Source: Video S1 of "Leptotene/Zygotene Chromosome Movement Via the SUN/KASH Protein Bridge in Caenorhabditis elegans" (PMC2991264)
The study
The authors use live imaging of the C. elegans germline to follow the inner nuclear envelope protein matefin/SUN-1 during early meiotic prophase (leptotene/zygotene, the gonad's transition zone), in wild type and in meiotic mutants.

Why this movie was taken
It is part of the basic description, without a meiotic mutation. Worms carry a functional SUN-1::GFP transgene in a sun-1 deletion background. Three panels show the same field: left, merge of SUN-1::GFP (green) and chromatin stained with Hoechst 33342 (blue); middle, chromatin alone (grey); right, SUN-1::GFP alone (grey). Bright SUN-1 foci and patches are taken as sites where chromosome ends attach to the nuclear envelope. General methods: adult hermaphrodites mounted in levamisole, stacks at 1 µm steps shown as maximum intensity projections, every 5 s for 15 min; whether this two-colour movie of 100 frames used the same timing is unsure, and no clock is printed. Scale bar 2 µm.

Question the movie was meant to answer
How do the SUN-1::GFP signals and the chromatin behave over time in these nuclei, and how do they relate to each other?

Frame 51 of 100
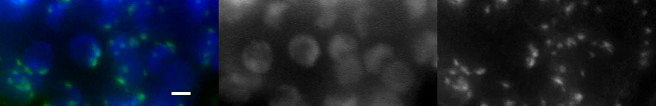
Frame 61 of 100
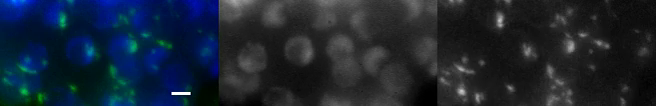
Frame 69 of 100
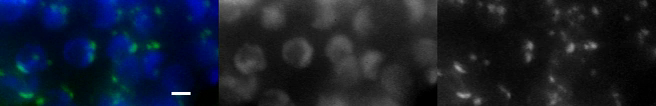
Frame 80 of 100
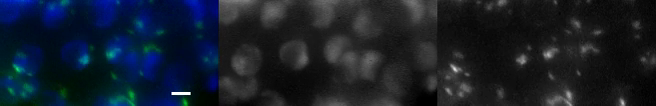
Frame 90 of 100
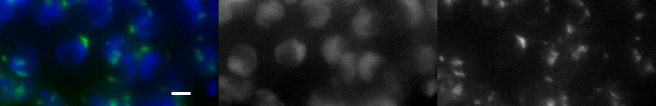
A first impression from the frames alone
Bright chromatin sector turns after SUN-1 with a delay. Seen, here and in the notes: the bright sector swings with SUN-1 when the two lobes reunite (about 51-61) and again by about 45 degrees during the nearly 2 µm slide (80-90), trailing by one to two frames. Inference: chromosomes are towed by their ends and act as a viscous, compliant load. Two caveats apply. The delay is close to the sampling interval, so sequential capture of the two channels could contribute. The summary also credits the neighbouring nucleus with the same delay, but the notes and sheets do not establish that.

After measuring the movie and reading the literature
Chromatin delay behind SUN-1 may be camera timing
In one of six worm germline nuclei measured, the bright DNA crescent swings with the chromosome-end patches about one frame late, but the drifting sample hints at a similar delay between the two colours, so a real mechanical lag is not shown.

In early meiosis, worm chromosomes are attached by their ends to SUN-1 patches in the nuclear envelope, and forces outside the nucleus move those patches. The first reader saw the bright chromatin crescent of one nucleus swing one to two frames after the patches and read it as a viscous load being towed.

What could not be tested comes first. The Methods passages I read do not say which colour was taken first, or how far apart. No other movie has chromatin. And the sample drifts too little during the swings to time the colours there.

The swing is real, in one of six nuclei measured. In the central nucleus SUN-1 turned from +30° to -36° over frames 82-88 and chromatin from +7° to -41° by frame 91; a smaller swing occurred in frames 50-58. Chromatin is 0.97 frame late (95% 0.16-1.23), stable over 18 settings, and 1.12 and 1.18 frames late in the two events taken separately. Frames match timed panels in Figure 1A by eye, so a frame is 5 s. Five other nuclei gave no dependable lag.

A drifting sample carries both labels together, so a delay between colours in drift is instrumental. Early in the film, chromatin drift trails SUN-1 drift with a peak near +0.6 frame, and image registration prefers +0.5. This supports Hoechst before GFP but is not decisive: resampling gives no or opposite asymmetry in 4-7% of cases, the right half of the field alone is uninformative, and late frames give -0.76 with an interval from -1.1 to 1.27. My first, tighter estimate (0.57) came from a regression that simulation shows to be biased upwards, so I withdraw its interval.

Models do not separate the readings: offset only R2 0.756, full-frame delay 0.760, offset plus 3 s relaxation 0.779, relaxation without offset 0.792. With the offset fixed at 0.57 the observed peak is late (p 0.018), ignoring the offset's error.

The source paper already reports that SUN-1 movement correlates with and elicits chromatin polarization, and that a patch pulled chromatin outward in this nucleus. Figures S1 and S3 add no chromatin timing. I found no measured lag there or in passages of related papers.

Conclusion: co-movement is real and known. The delay is seen in one nucleus, and at least partly an effect of colour timing is the likelier reading (0.65 for half or more). Viscous towing is neither shown nor excluded.

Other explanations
1. Viscous, compliant load towed by its ends (first reader). For: lag in 2 of 2 events of A; damped chromatin swing (gain about 0.6-0.9); relaxation of 1-2 frames with no offset fits best by a little (R2 0.792). Against: 1 of 6 nuclei; offset not excluded and probably present; damping also follows from blurred Hoechst and unseen attachments. Likelihood of a real lag of 1 s or more: 0.4; viscosity as its cause untested.
2. Whole nucleus rotates, no true lag. For: allowed within error. Against: SUN-1 foci split and fuse and SUN-1 turns farther than chromatin. About 0.15 as sole cause.
3. Shared-centre tracking artefact. Against: would act at zero lag; peak survives three smoothings and centres independent of brightness. Under 0.05.
4. GFP bleed into the Hoechst panel. Against: gives zero lag; bright SUN-1 outside the nucleus has no match in the chromatin panel by eye. Under 0.05.
5. Panels re-timed in editing. Against: panels match the merge at zero shift, but merge and panels could share one error. About 0.05.

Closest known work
Nearest: PMC2991264 (source, opened): same nucleus; coupling and outward pulling reported. Left as new: only the delay, which is not established.
PMC8656277 (budding yeast, opened by keyword): telomere transport drags the attached envelope, with recoil and passive motion. Same end-led towing; no chromatin lag in passages read.
PMC4263375 (mouse, opened by keyword): heterochromatin rotates rapidly; no lag in passages read.
PMC6823321 (review, opened by keyword): ends dragged along microtubules at about 109-125 nm/s; no chromatin lag in passages read.
PMC9140367 (review, opened by keyword): nothing on lag.
PMC9232156, PMC3342934 (models, search abstracts only, not opened).

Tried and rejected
Regression drift clock: biased upwards by noise in the drift, shown by simulation, replaced by symmetric measures; its reverse form also gave positive values (0.15, 0.39), a sign of the same bias. Drift clock in f46-96: uninformative, wrong sign. Lag in nuclei B-F: not established, including with manual seeds. A, f1-45: weak. Reverse prediction (chromatin predicting SUN-1) R2 0.015 against 0.22-0.40 forward: not used as proof of direction, since offset and smoothness bias it. First drift script failed.

